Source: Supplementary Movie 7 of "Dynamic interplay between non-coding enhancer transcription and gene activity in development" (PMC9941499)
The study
The authors use two-colour live imaging in Drosophila embryos to follow transcription of a reporter gene and non-coding transcription at its linked enhancer in the same nuclei, and ask how the two relate.

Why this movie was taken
It examines a natural enhancer, the Ubx bx region enhancer (BRE), in its original orientation. The transgene carries an MS2-tagged yellow reporter gene with the PP7-tagged BRE placed downstream. Nascent MS2 RNA is bound by MCP-GFP (green) and nascent PP7 RNA by mCherry-PCP (magenta), so sites of active transcription can appear as nuclear dots. His2Av-eBFP2 marks nuclei (grey). The same field appears twice: left, apparently PP7 with nuclei; right, apparently MS2 with nuclei (panel assignment inferred from the colours). Maximum projections of 18 planes 0.6 µm apart, about 16.8 s per frame, from entry into nuclear cycle 14; printed clock 0.0 to 50.0 min. Anterior left, lateral view. Scale bar 30 µm.

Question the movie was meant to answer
Do green and magenta transcription dots appear in the nuclei, when and where, and how do the two signals compare?

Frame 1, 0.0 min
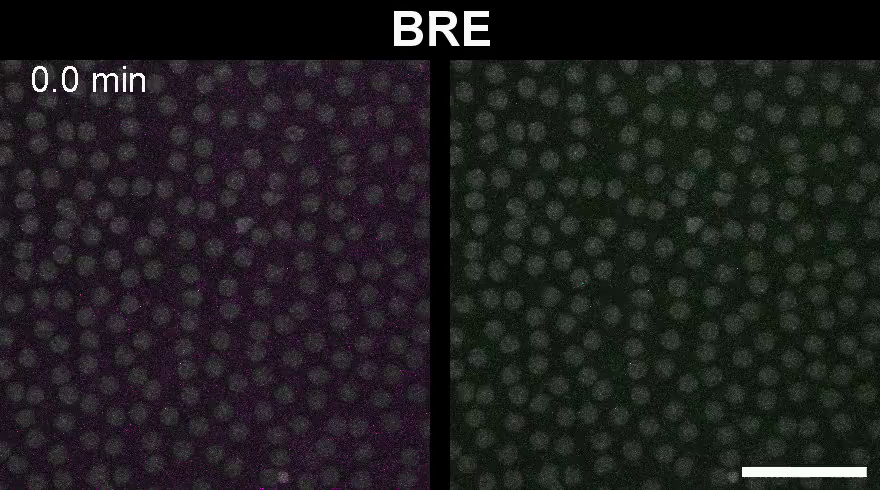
The blastoderm is still a syncytium here: nuclei share one cytoplasm beneath the embryo surface and have just entered cycle 14, the long interphase in which, as known from other work, zygotic transcription rises broadly and membranes grow down to cellularize them. His2Av shows small, round, separate nuclei about 5 µm across, as expected just after mitosis 13, before interphase swelling; their somewhat uneven spacing probably reflects recent division.

Each nucleus should carry the transgene. Patterning factors binding the BRE, a Ubx enhancer, can activate the yellow promoter, while polymerase may also transcribe the enhancer itself. Nascent yellow RNA folds MS2 hairpins that gather MCP-GFP; RNA crossing the tagged BRE gathers mCherry-PCP. A dot therefore means several polymerases are engaged at that locus, and comparing dots asks whether natural enhancer transcription accompanies, precedes or is separate from gene activity.

Neither transcription unit is convincingly active yet. MCP-GFP forms no clear nuclear focus, and mCherry-PCP is mostly a diffuse haze, with scattered specks that often lie between nuclei and so are more likely noise or coat-protein aggregates than nascent RNA. Mitosis aborts transcription, so polymerases probably have yet to reload and make enough tagged RNA to detect.

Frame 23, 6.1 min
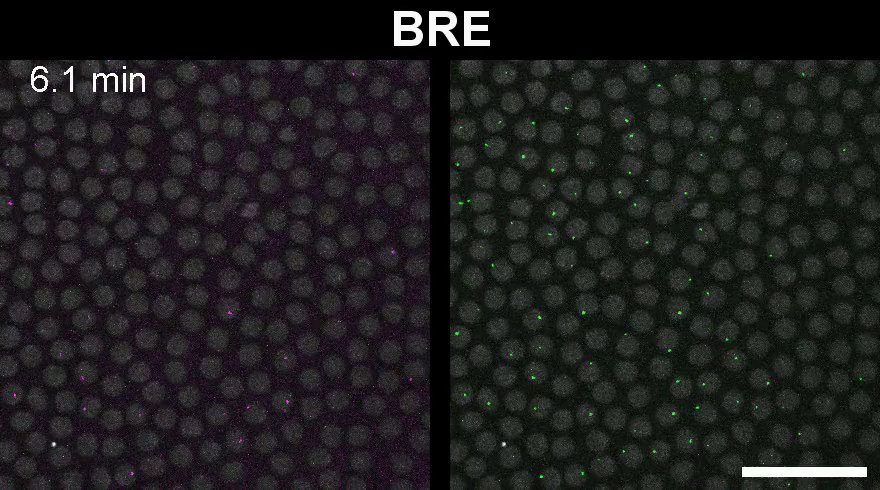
The yellow promoter has switched on in about a third of nuclei, and enhancer transcription is appearing later and more rarely. The first MCP-GFP foci appear at about 2 min and multiply mostly after 3 min. By 6.1 min they mark a little over 40% of nuclei in the anterior and middle thirds of the field but only about one in seven in the posterior third, so activating inputs to the BRE are probably weak there. Neighbours differ, so each locus probably fires stochastically as activators and polymerase reload.

Clear mCherry-PCP foci are nearly absent until about 4 to 5 min, and only about 17 nuclei carry one by 6.1 min. Nearly all of those also carry MCP-GFP, so BRE transcription mostly follows gene activity. The exception is a posterior nucleus with a steady mCherry-PCP focus from about 4 min and no MCP-GFP, so the BRE can be transcribed without detectable yellow. The general lag could reflect later initiation at the BRE or polymerase reading through from yellow. Slow mCherry detection is a weaker explanation: in the study's sibling reporters with a promoter placed at the enhancer, PP7 foci are already plentiful by 4 to 5 min.

Nuclei have swelled slightly, from about 4.8 to 5.2 µm, and spaced more evenly, as expected for early interphase.

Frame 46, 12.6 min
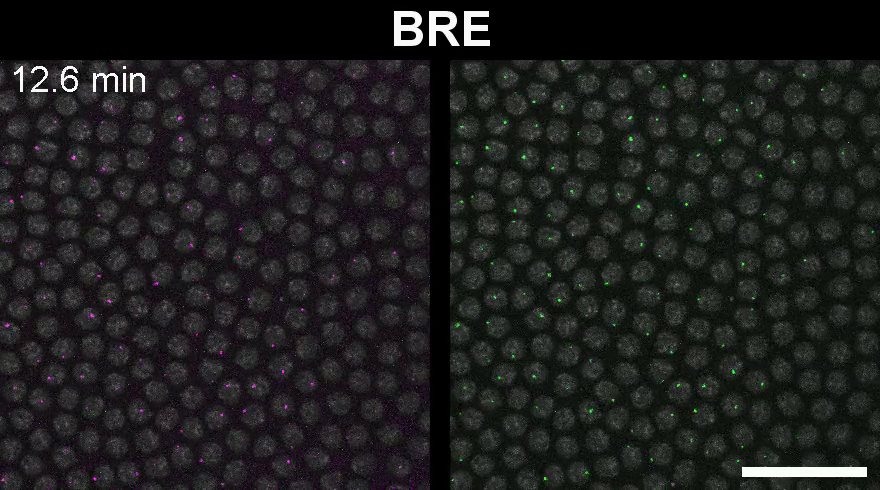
Enhancer transcription is catching up with gene activity, and mostly at the same loci. Nuclei with mCherry-PCP foci rise about fourfold, mainly between 6 and 10 min, then level off, while those with MCP-GFP rise only from about 65 to 84. More than four fifths of PP7-active nuclei also carry MS2 at 12.6 min, though some MS2 foci still lack a PP7 partner. Two neighbouring nuclei toward the upper edge had MCP-GFP foci at 6.1 min, gain mCherry-PCP by about 7.3 min and remain active in both channels at 12.6 min.

The order is consistent: where both units switch on, PP7 typically follows MS2 by 3 to 4 min. Polymerases in fly embryos elongate at about 1.7 kb/min on average [PMC8162642], so such a delay would carry one through several kilobases, as expected if it read from yellow into the downstream BRE. That requires the PP7 tag to be read in the same direction as yellow, which is not known here; a later-firing BRE start site remains possible. Read-through cannot explain every locus. The posterior nucleus with PP7 alone keeps it throughout, and another gains PP7 from about 8.5 min, both without MCP-GFP.

His2Av looks more granular, probably as interphase chromatin reorganizes. One irregular nucleus shrinks and fades by about 10 min, probably a defective nucleus sinking into the yolk.

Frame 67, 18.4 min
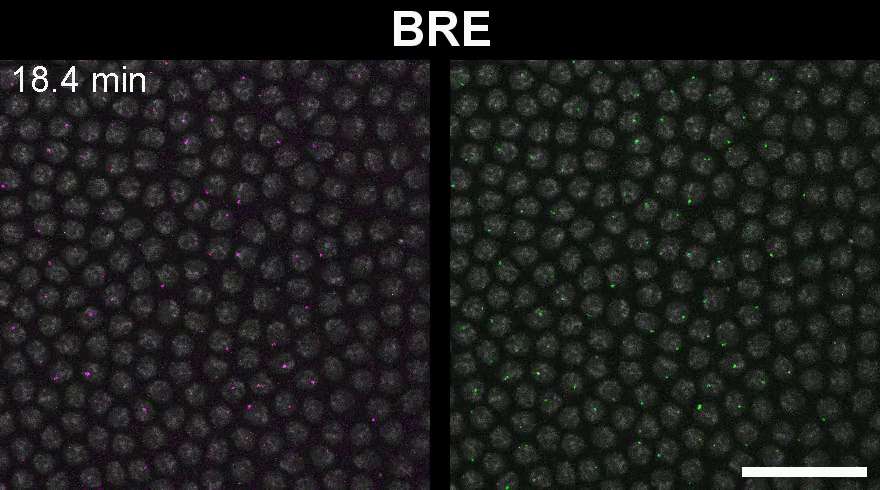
Gene and enhancer transcription are sustained overall, but activity has begun to draw back in the anterior third of the field. PP7 foci there fall by about a third, and MCP-GFP foci become fewer and about a quarter dimmer. The middle third holds its PP7 and gains some MS2, while the posterior third stays sparse. The total number of active nuclei therefore barely changes, and the shift probably reflects patterning inputs to the BRE changing along the anterior-posterior axis rather than fading detection, which should affect all regions.

Individual loci behave differently. The adjacent pair toward the upper edge keeps mCherry-PCP throughout, although one weakens, whereas one of two neighbouring bright loci farther down loses its strong focus between about 17 and 18.4 min. In the posterior nucleus that carried PP7 alone, PP7 fades by about 15 min and MCP-GFP then switches on, the reverse of the usual order. Because tagged nascent RNA should leave the locus after termination, persistence over several minutes probably means repeated polymerase loading, while brightening and loss suggest bursts.

The strongest lower-posterior mCherry-PCP foci at 18.4 min have bright MCP-GFP partners, so enhancer transcription still accompanies gene activity rather than visibly silencing it.

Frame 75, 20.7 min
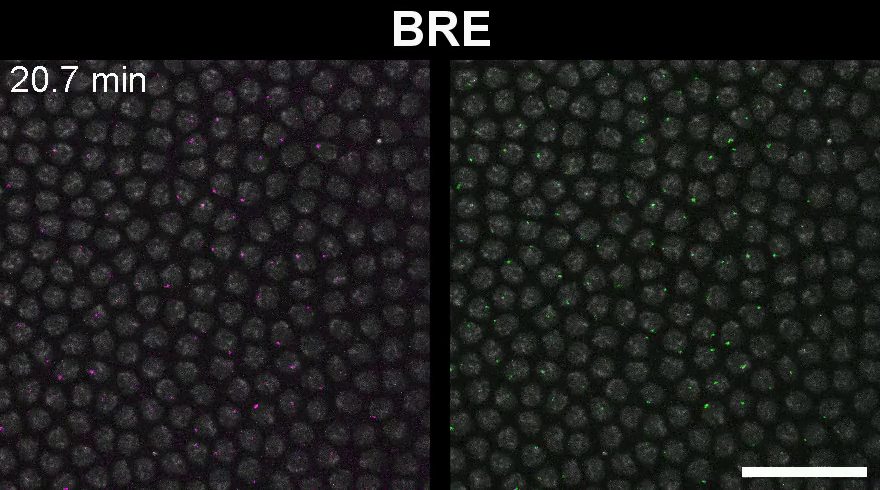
Both transcription units remain active with no clear new wave of recruitment, while the anterior retreat of enhancer transcription continues. PP7-active nuclei in the anterior third have fallen from 29 at 12.6 min to 17, while the middle third holds about 30 and the posterior third gains a few. MCP-GFP foci remain more numerous and have not fallen further in the anterior since 18.4 min. PP7 may thin faster there because fewer or weaker polymerase convoys reach the BRE, or because its start site loses input first.

Elsewhere, individual loci tune their output. One mCherry-PCP focus near mid-field, weak at 18.4 min, brightens by 20.4 min, while one at the anterior side fades. The adjacent pair toward the upper edge still carries signal, now for more than 13 min since PP7 first appeared there, and the strong lower-posterior locus stays bright in both channels. Such endurance probably reflects repeated loading of polymerases, since a single polymerase should clear a reporter-sized unit within minutes. Because strong PP7 and MS2 coexist at the same loci, sustained BRE transcription does not visibly shut off yellow on this timescale, although a partial damping could not be seen this way.

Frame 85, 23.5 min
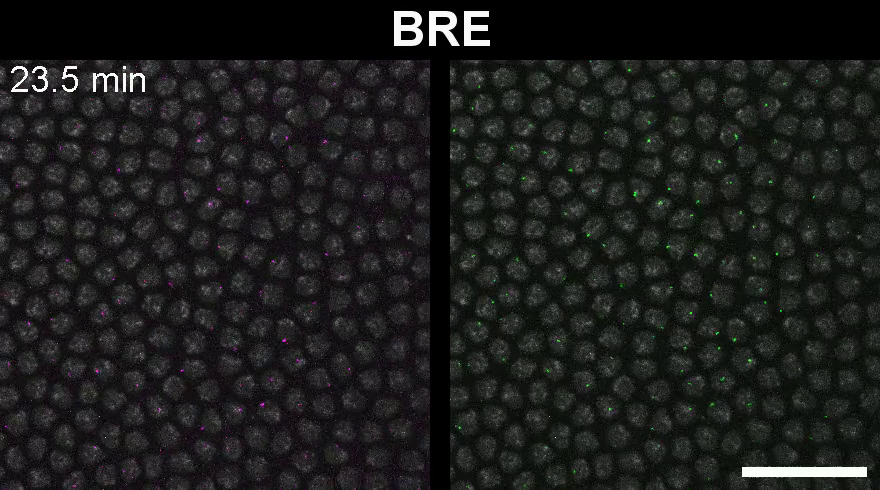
Yellow activity is now leaving the anterior third of the field, where enhancer transcription had already thinned, while loci in the middle keep firing. Anterior nuclei with MCP-GFP fall from about 29 to 17 after a brief rise near 22 min, and the few remaining anterior mCherry-PCP foci flicker: one brightens at about 21.2 min and dims within a minute or so, and another near the anterior edge weakens gradually. Both units therefore probably lose activator input there; bleaching could contribute, but it should not spare other loci.

Elsewhere, the strong lower-posterior locus still carries both signals, and a second mCherry-PCP focus in the lower posterior, weak at 20.7 min, becomes prominent by 23.5 min at a nucleus that already carried MCP-GFP. One nucleus in the lower middle behaves differently: a PP7 focus appears from about 22 min with no MCP-GFP there before or alongside it. Polymerases arriving from yellow should first have made MS2-tagged RNA, so this locus suggests that the BRE can start transcription by itself, unless yellow output stayed below detection. Strong BRE transcription still occurs alongside yellow elsewhere, which argues against simple mutual exclusion but does not establish which drives the other.

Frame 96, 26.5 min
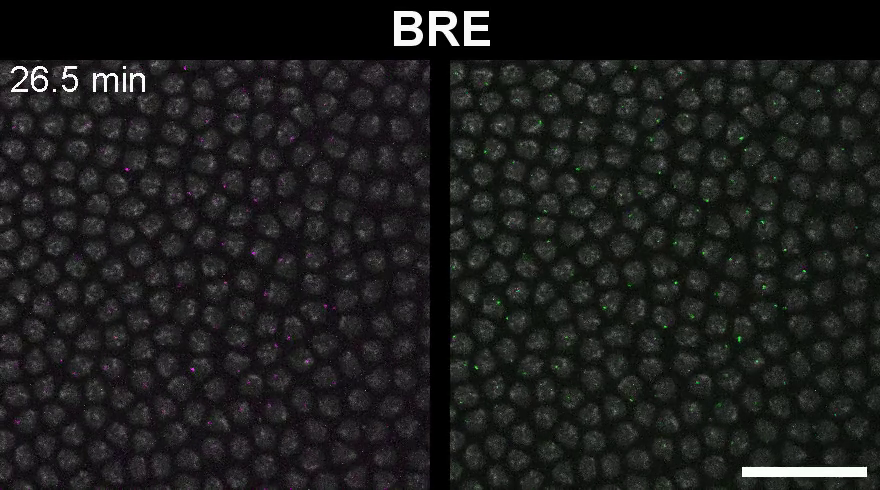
Gene and enhancer transcription now separate in both directions at single loci. One strong lower-posterior locus loses about half of its mCherry-PCP signal between 24.6 and 26.5 min while its MCP-GFP stays bright, so yellow continues while BRE transcription falls. Because PP7 usually trails MS2 by about 3 min, such a dip could also be the late echo of an earlier lull in yellow. The lower-middle nucleus that gained PP7 without MS2 goes the other way: its mCherry-PCP becomes one of the strongest in the field and still has no MCP-GFP. Read-through from yellow cannot readily explain that locus, whereas initiation within or near the BRE can. Another lower-posterior locus dims in both channels, which looks more like a shared burst ending.

Several bright MCP-GFP foci in the upper middle weaken, along with at least two nearby mCherry-PCP foci. Meanwhile an upper-anterior mCherry-PCP focus strengthens by about 25 min and persists with MCP-GFP at the same nucleus. A few lower-anterior MCP-GFP foci also stand out by 26.5 min, so the anterior thinning noted earlier is partial rather than a steady shutdown, and bursting probably accounts for some of it.

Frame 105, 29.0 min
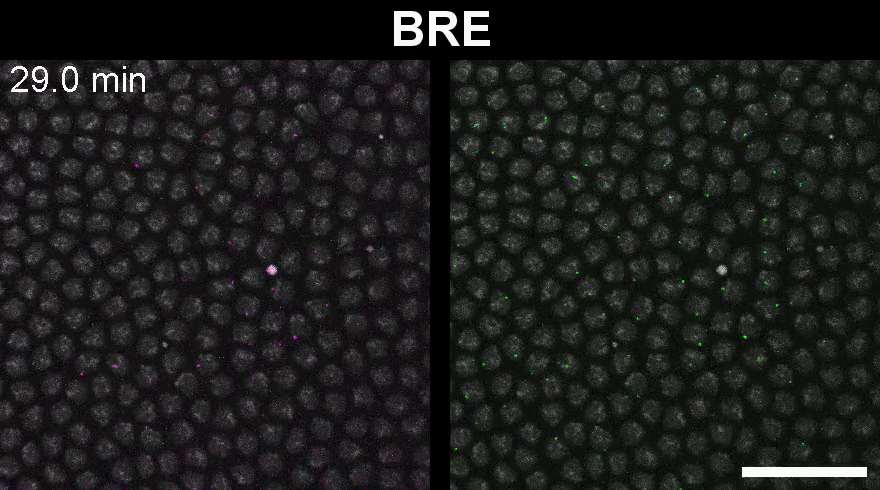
Enhancer transcription is declining faster than yellow transcription: PP7-active nuclei roughly halve, from 37 to 19, while MS2-active nuclei fall only from about 58 to 44. The lower-middle focus that carried PP7 without MS2 is still strong at about 28 min but faint by 29.0 min, after some 7 min with no visible yellow activity. Others in the lower middle and posterior also weaken, and at least one dimming posterior PP7 site keeps its MCP-GFP focus.

By contrast, the lower-posterior locus whose PP7 had sagged while MS2 stayed bright is nearly dark in PP7 just before 27 min, then brightens again beside strong MCP-GFP by 29.0 min. That rebound comes about 2 min after MS2 peaks there near 27 min, so the separation looks temporary, as expected if enhancer transcription trails each burst of yellow or bursts intermittently by itself. The upper-anterior PP7 focus persists throughout, probably through repeated polymerase loading.

A bright body about 2–3 µm wide appears between nuclei by 27.4 min, with smaller ones elsewhere. Their size, location and signal in both panels point to autofluorescent or cytoplasmic particles, not transcription sites.

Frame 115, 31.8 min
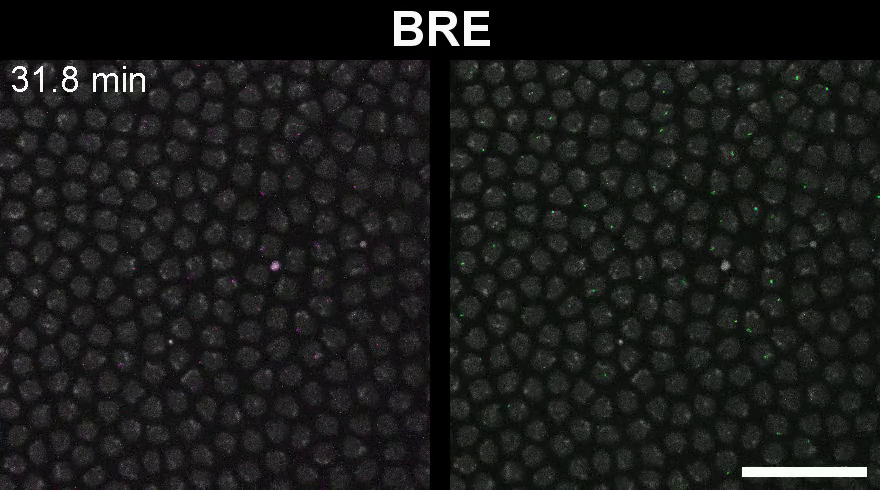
Enhancer transcription is winding down across much of the field, and yellow activity is retreating with it, most clearly in the anterior. The long-lived upper-anterior locus shuts down in order: MCP-GFP weakens first and is nearly gone by about 31 min, while mCherry-PCP holds to about 31.3 min and is below detection by 31.8 min. Yellow initiation there therefore probably stopped first and the last polymerases then cleared the BRE, or two linked units closed in turn. Anterior nuclei with MCP-GFP fall from about 16 to 6, including many lower-anterior foci seen at 29.0 min, while most middle and posterior loci keep theirs. This supports the earlier regional trend, perhaps reflecting changing activator or repressor input to the BRE.

His2Av dims abruptly by about 15% near 29.3 min, more like a focal or illumination change than bleaching, so it may exaggerate the overall loss, but the anterior focus outlasted that drop.

In the lower posterior, the locus that had rebounded brightens again in mCherry-PCP around 31.0 min while its MCP-GFP stays moderate, then eases by 31.8 min with both signals still detectable. Enhancer transcription rises there without shutting the gene off.

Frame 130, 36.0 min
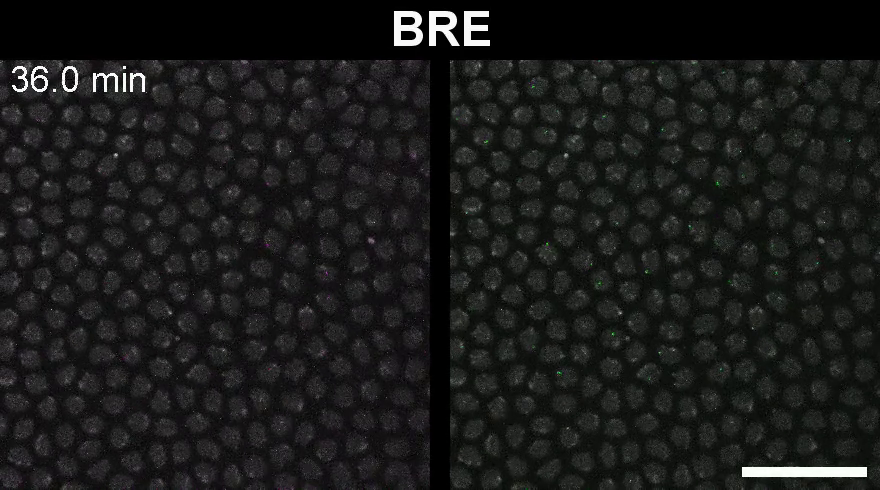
Transcription is falling steeply across the field, with the enhancer closer to silence than the gene: MS2-active nuclei drop from about 33 to 14, and PP7-active nuclei from about 11 to 2. mCherry-PCP foci that were still clear near mid-field at 31.8 min mostly fade over the next two to three minutes, one holding to about 33.2 min. MCP-GFP foci also become fewer, most plainly in the posterior third, where about three quarters drop out. The retreat therefore reaches beyond the anterior and probably reflects loss of activator input to the BRE or growing repression.

Some loci resist: an upper-middle MCP-GFP focus persists from about 33 to 36 min with only a trace of PP7, and others remain lower in mid-field, mostly without a clear PP7 partner. The lower-posterior locus also loses PP7 by about 32.4 min while MCP-GFP continues, and this time PP7 does not rebound. Yellow may thus outlast BRE transcription, but the diffuse mCherry-PCP haze has also faded to a small fraction of its starting level, so weaker PP7 detection could exaggerate the difference. His2Av is steady here, so reduced polymerase loading probably contributes. Nothing here suggests that BRE transcription falls to release the gene from inhibition, because yellow declines too.

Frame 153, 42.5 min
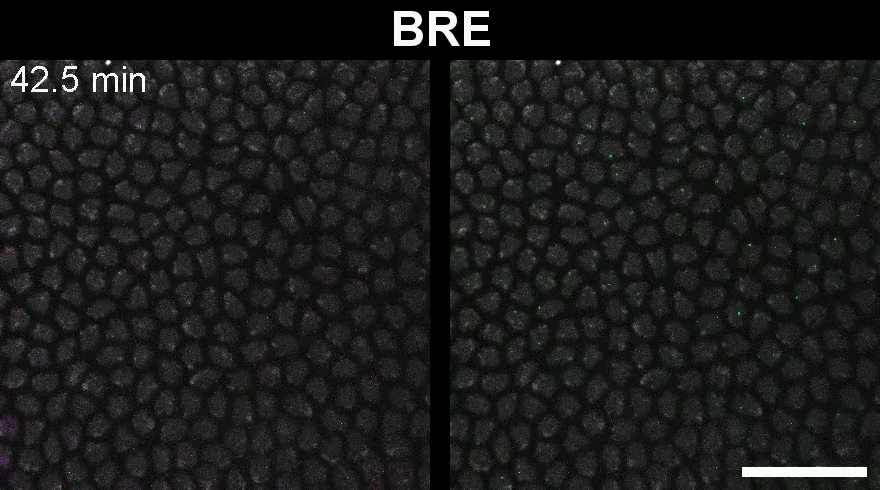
Enhancer transcription is now close to silent, but the yellow promoter stages a brief, partial recovery. MS2-active nuclei roughly double from about 14 at 36.0 min to 27 near 40 min, across all regions, then fall back to about 14 by 42.5 min. Most of these foci last only a minute or two, and they are mostly without a clear mCherry-PCP partner. Yellow bursts this bright and long were usually followed by PP7 earlier in the cycle. The coupling has therefore weakened, through polymerases no longer reaching or starting in the BRE, or through lost sensitivity now that the mCherry-PCP haze is almost gone.

One mid-anterior locus gives a clear ordered view. Its MCP-GFP focus is bright by 38.3 min, weak mCherry-PCP follows around 39 min and is strongest near 41.3 min, and by 42.5 min MS2 has largely gone while faint PP7 remains. That matches the 3-minute delay seen earlier. Polymerases reading from yellow into the downstream BRE would produce that sequence, though a delayed BRE start would too.

His2Av shows nuclei becoming angular and more elongated, and in places crowded, while their overall size hardly changes, probably as cellularization advances and packing forces reshape them.

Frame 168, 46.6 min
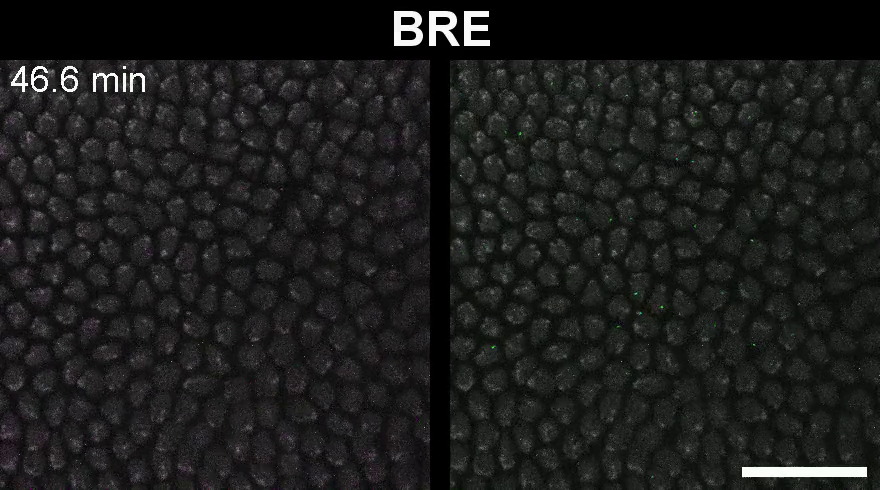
Enhancer transcription stays near silence while the yellow promoter keeps firing sparsely, with different loci now taking turns. Several posterior MCP-GFP foci bright at 42.5 min weaken or vanish over the next one to two minutes. By 46.6 min a few others stand out toward the anterior and in a small mid-field group; one lower-anterior focus is already visible at 45.8 min. mCherry-PCP gives only faint specks, no convincing foci. Late yellow activity therefore looks like isolated, brief bursts from a promoter receiving little activation. Weak bursts might also send too few polymerases into the BRE to detect, so the missing PP7 does not prove that the enhancer is untranscribed.

The nuclei drift and repack, and many in the lower field become elongated roughly along the dorsoventral direction. Cellularization, and perhaps the first tissue movements of gastrulation, probably drive this. His2Av forms brighter patches near the edge of many nuclei, possibly clustered heterochromatin.

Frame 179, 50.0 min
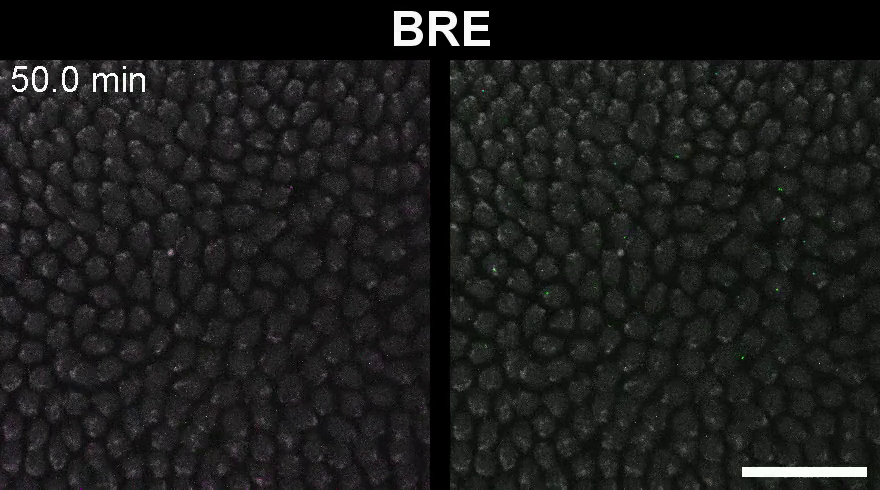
The yellow promoter ends the movie in the same sparse, bursting state, while enhancer transcription stays at or below detection. The small mid-field group of MCP-GFP foci persists in part to about 48 min and then mostly fades. A posterior locus lights up by 48.6 min and keeps its focus to 50.0 min, and another stands out lower in the posterior half only at the end. No convincing mCherry-PCP partner appears, so these bursts probably send few polymerases through the BRE, though reduced PP7 sensitivity remains possible.

A compact body between mid-field nuclei sharpens and persists in both panels; its position suggests debris or a cytoplasmic particle rather than a transcription site. Nuclei continue small shifts and remain elongated or angular, consistent with ongoing packing changes.

Across cycle 14, MS2 usually appeared first and lasted longest, and PP7 followed it at the same locus by about 3 min. That regular delay suggests polymerases passing from yellow into the BRE, or a BRE start that follows yellow. A few nuclei with PP7 alone show that detectable yellow activity is not required. Neither pattern shows mutual exclusion.

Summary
In this blastoderm, transcription factors bound at the BRE can activate the yellow promoter, while polymerases also transcribe the enhancer. Shortly after mitosis 13, neither unit is visibly active (0.0 min). Yellow starts first: MCP-GFP foci appear at about 2 min and occupy about a third of nuclei by 6.1 min, few of them in the posterior third. mCherry-PCP foci follow from about 4–5 min, multiply until about 10 min, and mostly sit at loci already transcribing yellow. Overall activity then holds for roughly ten minutes while individual loci burst, some for over 13 min, probably through repeated polymerase loading. Beneath that plateau, the anterior third begins to quieten from about 14 min and the middle holds to about 23 min; by 36.0 min few weak PP7 foci remain and yellow is sparse. Yellow recovers briefly near 40 min and keeps firing scattered bursts to 50.0 min, almost without PP7 partners. Nuclei meanwhile swell slightly, then become angular and elongated as cellularization probably advances. Lost activator input or growing repression could explain the decline; bleaching and focal shifts may exaggerate it.

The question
Largely answered for when and where. Both signals form nuclear dots, densest in the anterior and middle of this field. MS2 usually comes first (6.1 min), is more widespread, and lasts longest (36.0 and 50.0 min); PP7 peaks between about 10 and 20 min, when about four fifths of PP7-active nuclei also carry MS2. Among nuclei where both switch on early, PP7 follows MS2 in 95 of 101, typically by 3 to 4 min. Strong PP7 and MS2 coexist at the same loci, so enhancer transcription does not visibly silence the gene. The coupling is not strict: at 26.5 min one locus keeps MS2 while PP7 falls, and another carries strong PP7 with no MS2. The movie cannot establish how much PP7 comes from read-through and how much from BRE initiation, exclude partial damping of yellow, or rule out that fading PP7 detection creates the late difference.

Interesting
1. PP7 trails MS2 by about 3 min, both at first activation and in later fluctuations of the same nucleus, and one late locus shows the whole sequence (38.3 to 42.5 min). At about 1.7 kb/min [PMC8162642] a polymerase would cover roughly 5 kb, so it may run from yellow into the BRE. Confidence is high for the delay, moderate for its cause. A terminator between the units, a reversed PP7 tag, or deletion of the yellow promoter would test it.

2. A few nuclei transcribe the BRE without detectable yellow: a posterior one from about 4 to 14 min, before its MS2 appears, and a lower-middle one from about 22 to 29 min. The BRE can probably initiate by itself. Confidence is moderate, since weak yellow could be missed. Imaging PP7 in embryos lacking the yellow promoter would test it.

3. Activity retreats first in the anterior, and a long-lived locus there loses MS2 and then PP7 between about 30.5 and 31.8 min. Patterning inputs to the BRE may be changing. Confidence is moderate for the trend, low for its cause. Counting foci by position in several embryos, then mutating BRE binding sites for candidate activators and repressors, would test it.

